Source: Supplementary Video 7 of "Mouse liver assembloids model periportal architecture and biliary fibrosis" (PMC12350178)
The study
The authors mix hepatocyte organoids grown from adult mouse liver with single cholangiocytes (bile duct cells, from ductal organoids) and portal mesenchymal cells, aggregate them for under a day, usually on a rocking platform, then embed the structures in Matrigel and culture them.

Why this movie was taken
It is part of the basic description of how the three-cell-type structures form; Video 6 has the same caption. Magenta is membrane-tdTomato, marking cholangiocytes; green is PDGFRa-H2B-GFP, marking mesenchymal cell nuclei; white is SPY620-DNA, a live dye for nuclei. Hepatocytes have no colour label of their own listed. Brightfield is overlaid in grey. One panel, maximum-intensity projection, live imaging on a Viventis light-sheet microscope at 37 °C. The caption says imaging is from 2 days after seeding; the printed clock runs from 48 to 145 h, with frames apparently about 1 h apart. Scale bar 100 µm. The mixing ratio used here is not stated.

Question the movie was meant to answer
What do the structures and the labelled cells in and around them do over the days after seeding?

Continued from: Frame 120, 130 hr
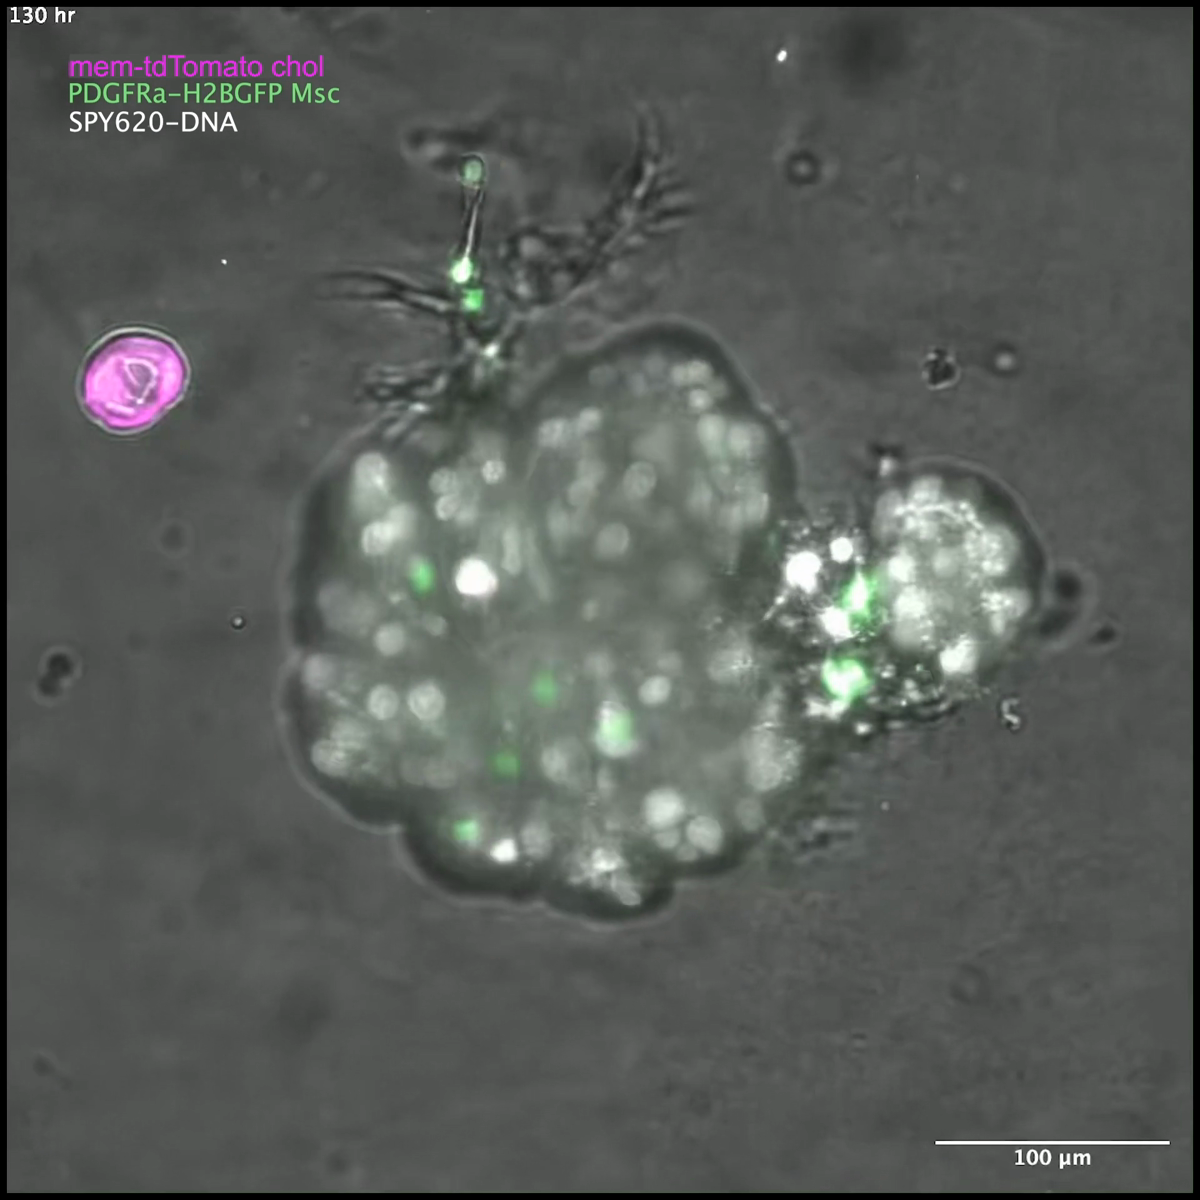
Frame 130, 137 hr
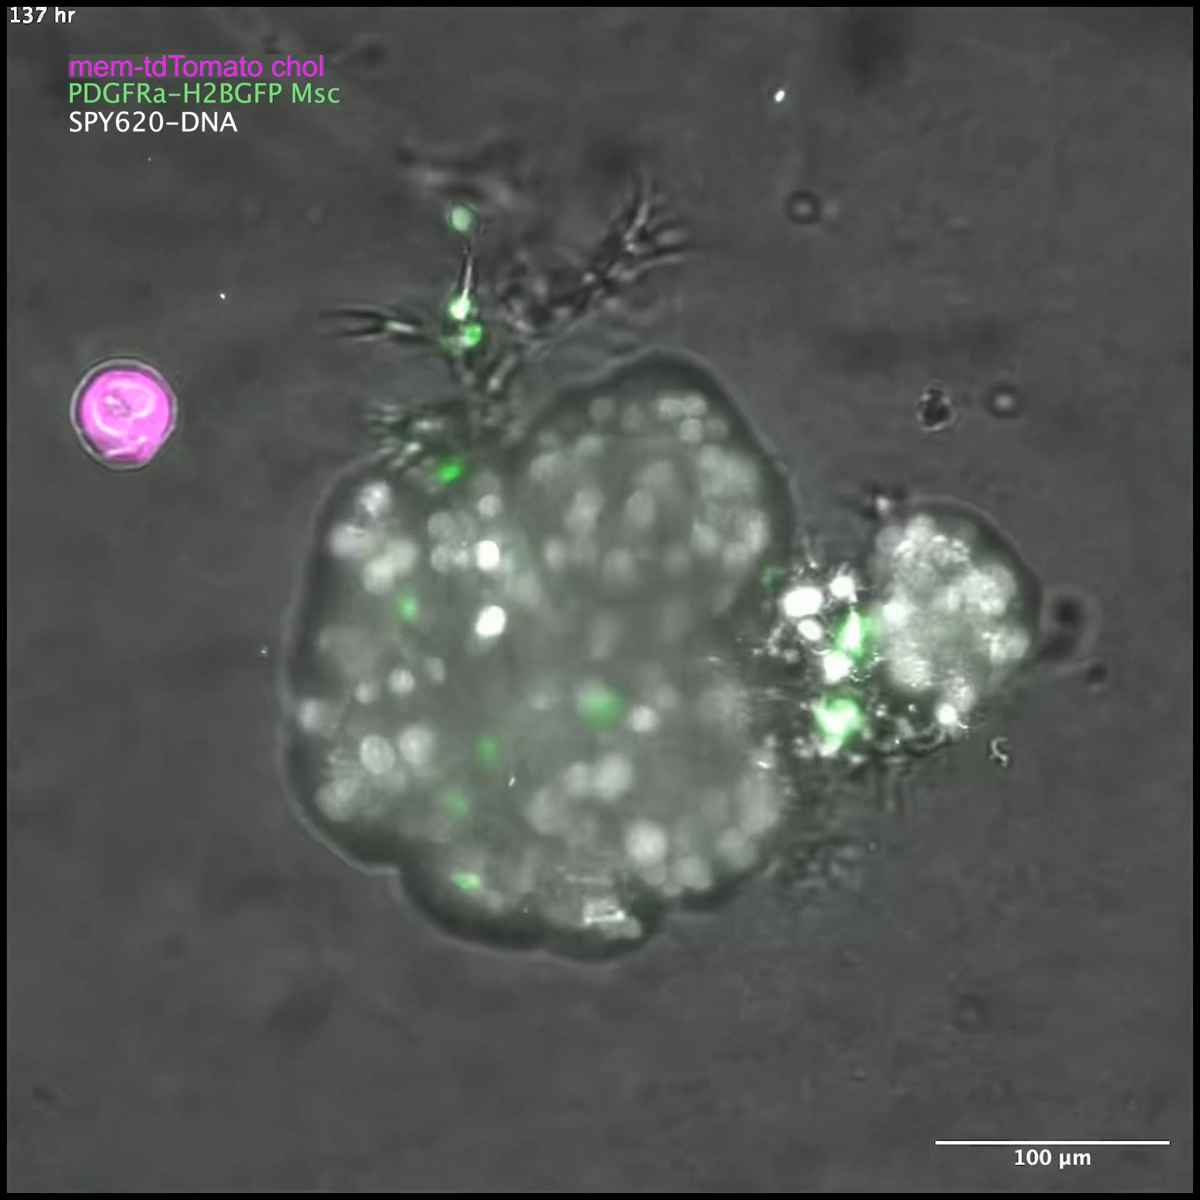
A hepatocyte deep in the large body probably completes a division. Its bright DNA mass stretches into a bar about 20 µm long at 135 h, like a metaphase plate, and at 136 h two compact masses lie roughly 30 µm apart across the bar's axis, as separated chromosome sets would. The mass formed from two touching nuclei, so this may be one binucleate hepatocyte gathering both chromosome sets onto a single spindle. Polyploid cells, hepatocytes among them, can cluster extra centrosomes into a two-pole spindle (PMC8534039). The long condensation suggests delayed mitosis, and whether the daughters recover is not yet visible.

The lone cholangiocyte cyst refills for longer than in earlier cycles. It enlarges until 136 h, when it is about 59 by 40 µm with a notch and several inner contours, then within an hour rounds to about 42 µm with folded tdTomato membrane inside. Slow swelling and sudden shrinkage again fit filling and leakage, though turning may add to the change.

Within the body's outline, one PDGFRa-H2B-GFP nucleus gradually moves about 25 µm off hepatocyte nuclei it overlapped, and another makes a similar jump after 133 h, favouring crawling. Outer processes gain little and the gap stays open.

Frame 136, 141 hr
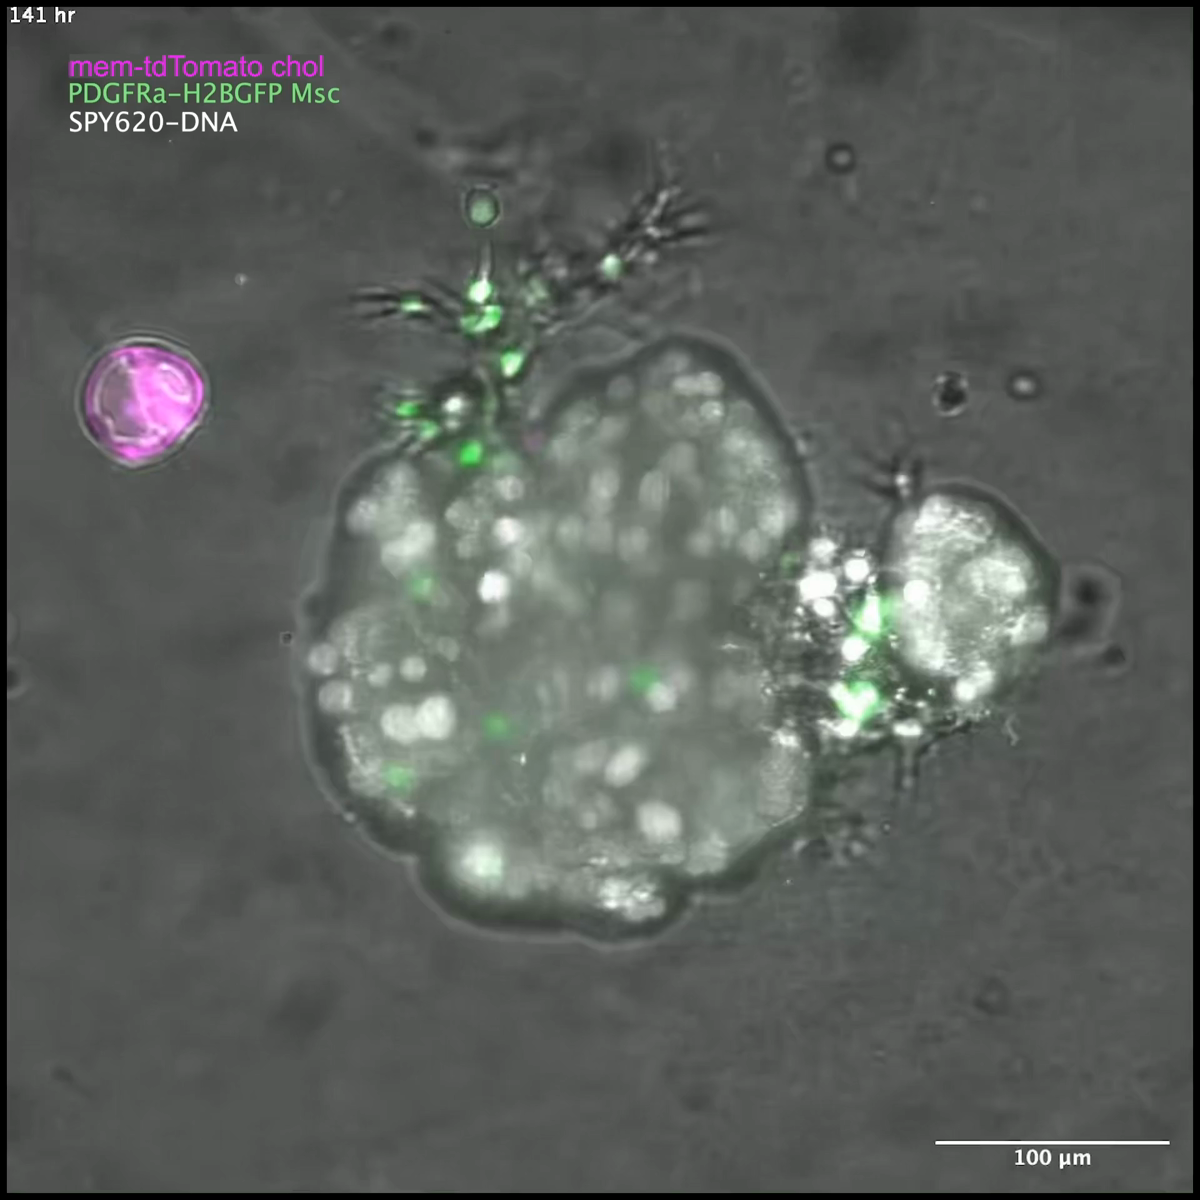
The lone cholangiocyte cyst enters another refilling phase, consistent with fluid returning to its lumen. A small inner loop persists at 138 h, opens by 139 h, and is a broad polygon from 140 h, while the outer diameter rises from about 44 to 53 µm. Width and height increase together, so turning alone explains this poorly.

In the large body, the two DNA masses from the presumed hepatocyte division recover at different rates. The upper pales by 139 h, as a decondensing daughter nucleus would. The lower shifts roughly 10 µm and stays bright longer, dimming only slightly from 140 h. Sister nuclei usually decondense together, so the lower one may be slow to leave mitosis, but both remain compact and unfragmented.

Near the lower outer margin, a PDGFRa-H2B-GFP nucleus travels about 30 µm outward past steadier nuclei, indicating mesenchymal crawling. Reporter signals at the upper edge strengthen over several hours, joined at the end by a faint tdTomato trace. Their joint return suggests a depth change, so the edge cholangiocyte's remnant had probably not been cleared.

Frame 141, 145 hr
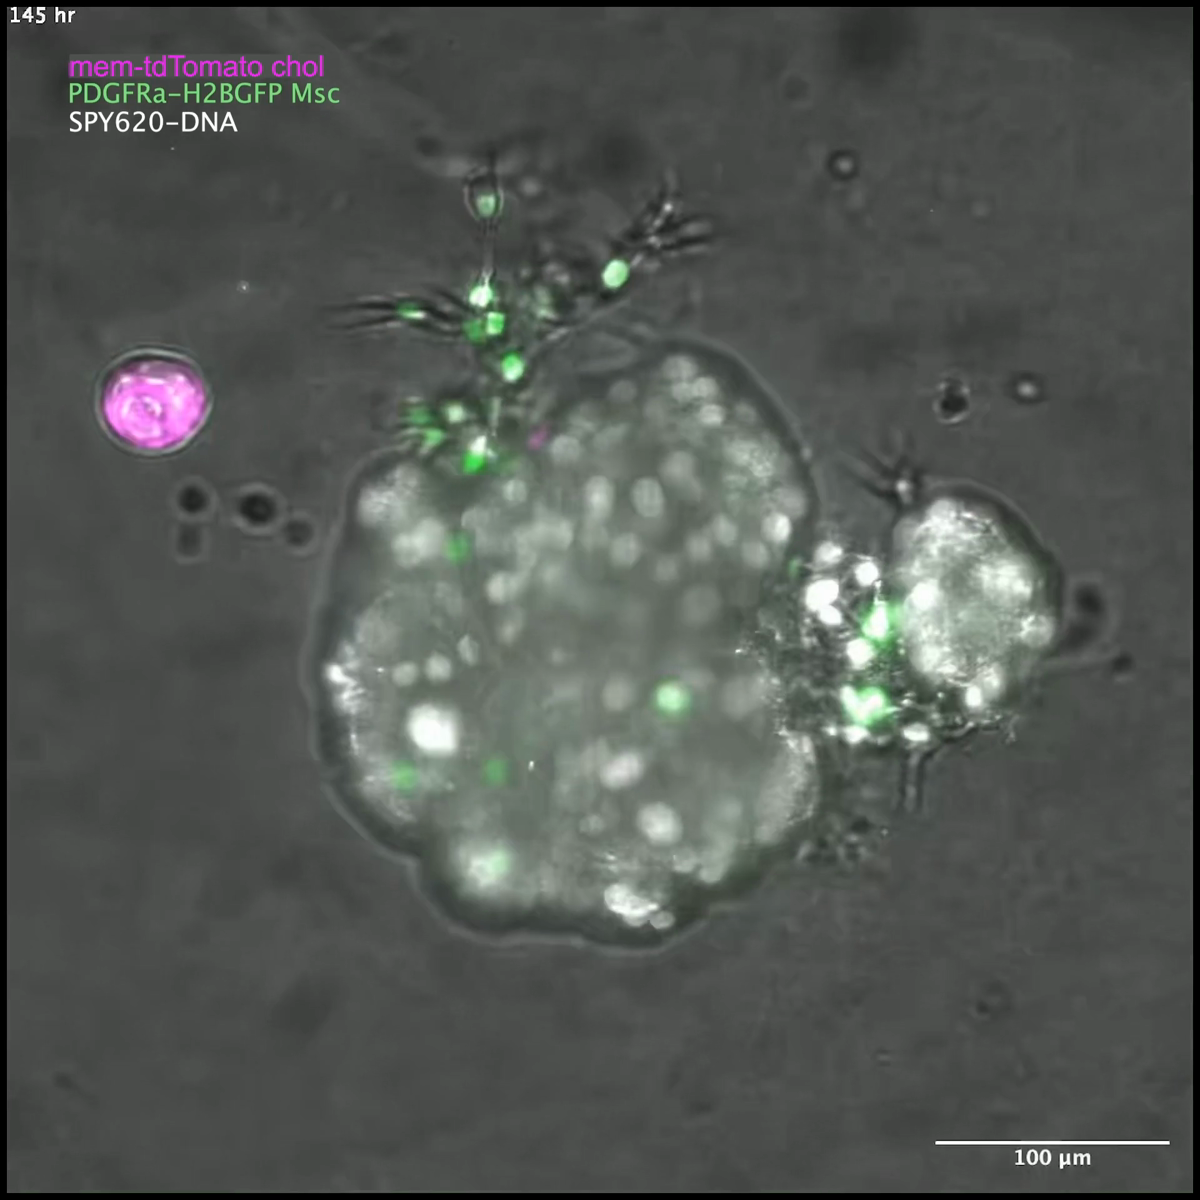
The lone cholangiocyte cyst collapses once more, and this time it probably ruptures or expels material. It is at its largest at 142 h, with one very broad lumen, but at 143 h its projected area has dropped by more than a quarter and a tdTomato-positive bulge sits on one side. Dark round bodies lie against it at 144 h and are scattered nearby at 145 h, when it is rounder and about 46 by 37 µm. The bodies lack clear tdTomato and could be passing debris, but rotation would not explain the bulge.

In the large body, the lower DNA mass also pales by 143 h, so both daughters of that division have probably decondensed. Two small DNA masses about 15 µm apart near the lower gap-side margin, bright only at 142 h, suggest another division. In the opposite lobe, two touching nuclei become one bright mass at 145 h. The earlier divider began in the same way, so this is perhaps a binucleate hepatocyte entering mitosis.

One PDGFRa-H2B-GFP nucleus crawls roughly 20 µm toward the upper edge. The gap remains open and the cyst remains separate, so this assembly shows no integrated duct.

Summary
Three liver cell types share this gel, but they behave largely separately. The unlabelled bulk, presumably hepatocytes, stays a cohesive, lobed body. It grows in one direction, from about 210 µm at 48 h to about 260 µm by 125 h, while its other axis stays near 230 µm, so its projected area rises by roughly a fifth; changed orientation could add to that. Probable divisions occur at 93–95, 110–112, 126–127 and 135–136 h, and at 124 h in the smaller body.

Mesenchymal cells, marked by PDGFRa-H2B-GFP nuclei, remain between the two bodies without drawing them together. Others crawl within the large body's outline, notably at 84–90 h, and at the upper edge probable mesenchymal processes explore the gel, one nucleus following by about 30 µm at 94–106 h. More reporter-positive nuclei are visible within the outline by 145 h, through division, arrival or changed depth.

The cholangiocyte overlapping the large body probably dies at 62–69 h. The edge cholangiocyte shrinks to a trace by 106 h; traces come and go with the depth of its neighbours, so its fate is uncertain. The lone cholangiocyte structure grows after about 77 h into a probable cyst that, from 88 h, repeatedly swells slowly and shrinks abruptly. Fluid secretion and leakage would explain this.

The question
The movie answers partly. The epithelial bodies persist and the larger one enlarges modestly (48, 93, 125 h). Mesenchymal cells stay associated and extend outward (72, 93, 125, 145 h), with some crawling at an unresolved depth. Cholangiocytes diverge: the one overlapping the body is already gone at 72 h, the edge one is reduced to a trace at 145 h, and the isolated one becomes cyst-like (125 h).

No cholangiocyte visibly integrates or forms a duct here, and the start of aggregation precedes the movie. In the companion Video 6, whose authors say formed assembloids can still recruit cells, a free cyst and a mesenchymal cluster come to overlap the body around 97–107 h; here the cyst stays apart to the end. In duct organoid co-cultures, mesenchymal contact stops duct cells dividing and can collapse organoids, while uncontacted ones expand (PMC8577825). The edge and lone structures here fit that pattern, but with one assembly, three obvious cholangiocyte structures and a projection, the movie cannot show how typical this is or prove that contact harms cholangiocytes.

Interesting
The cyst loses about a quarter to nearly half of its projected area in steps ending at 89, 92, 102, 113, 127, 137 and 143 h, most within an hour or two, and regains it over hours between most of them. Slow rise and sudden fall suggest that secretion builds pressure until the epithelium leaks or ruptures, as Hydra spheroids do (PMC8664257). I am fairly confident, since rotation would not favour slow rises over fast falls, though it could mimic single steps. Volumetric imaging with a fluorescent dextran, with and without CFTR inhibition, would test it.

One presumed hepatocyte takes about 12 h to divide: two nuclei meet and brighten at 123 h, form one mass, then a bar at 135 h and separated sets at 136 h. Other divisions here take two hours or less, so a general slowing by dye or light is unlikely. A binucleate cell may have joined both chromosome sets on one spindle; the pair that becomes one mass at 145 h may be starting the same way. Confidence is moderate; test with membrane and spindle reporters and ploidy measurement.

The mesenchymal nuclei in the gap hardly move for four days, while some within the body's outline crawl up to 60 µm in three hours and those at the upper edge advance slowly. Local matrix, crowding, distinct cell states or poor health of the gap cells, which lie among condensed debris, could explain this. I am fairly sure of the difference, not the cause; 3D tracking with membrane labels, a viability dye and altered adhesion would help.

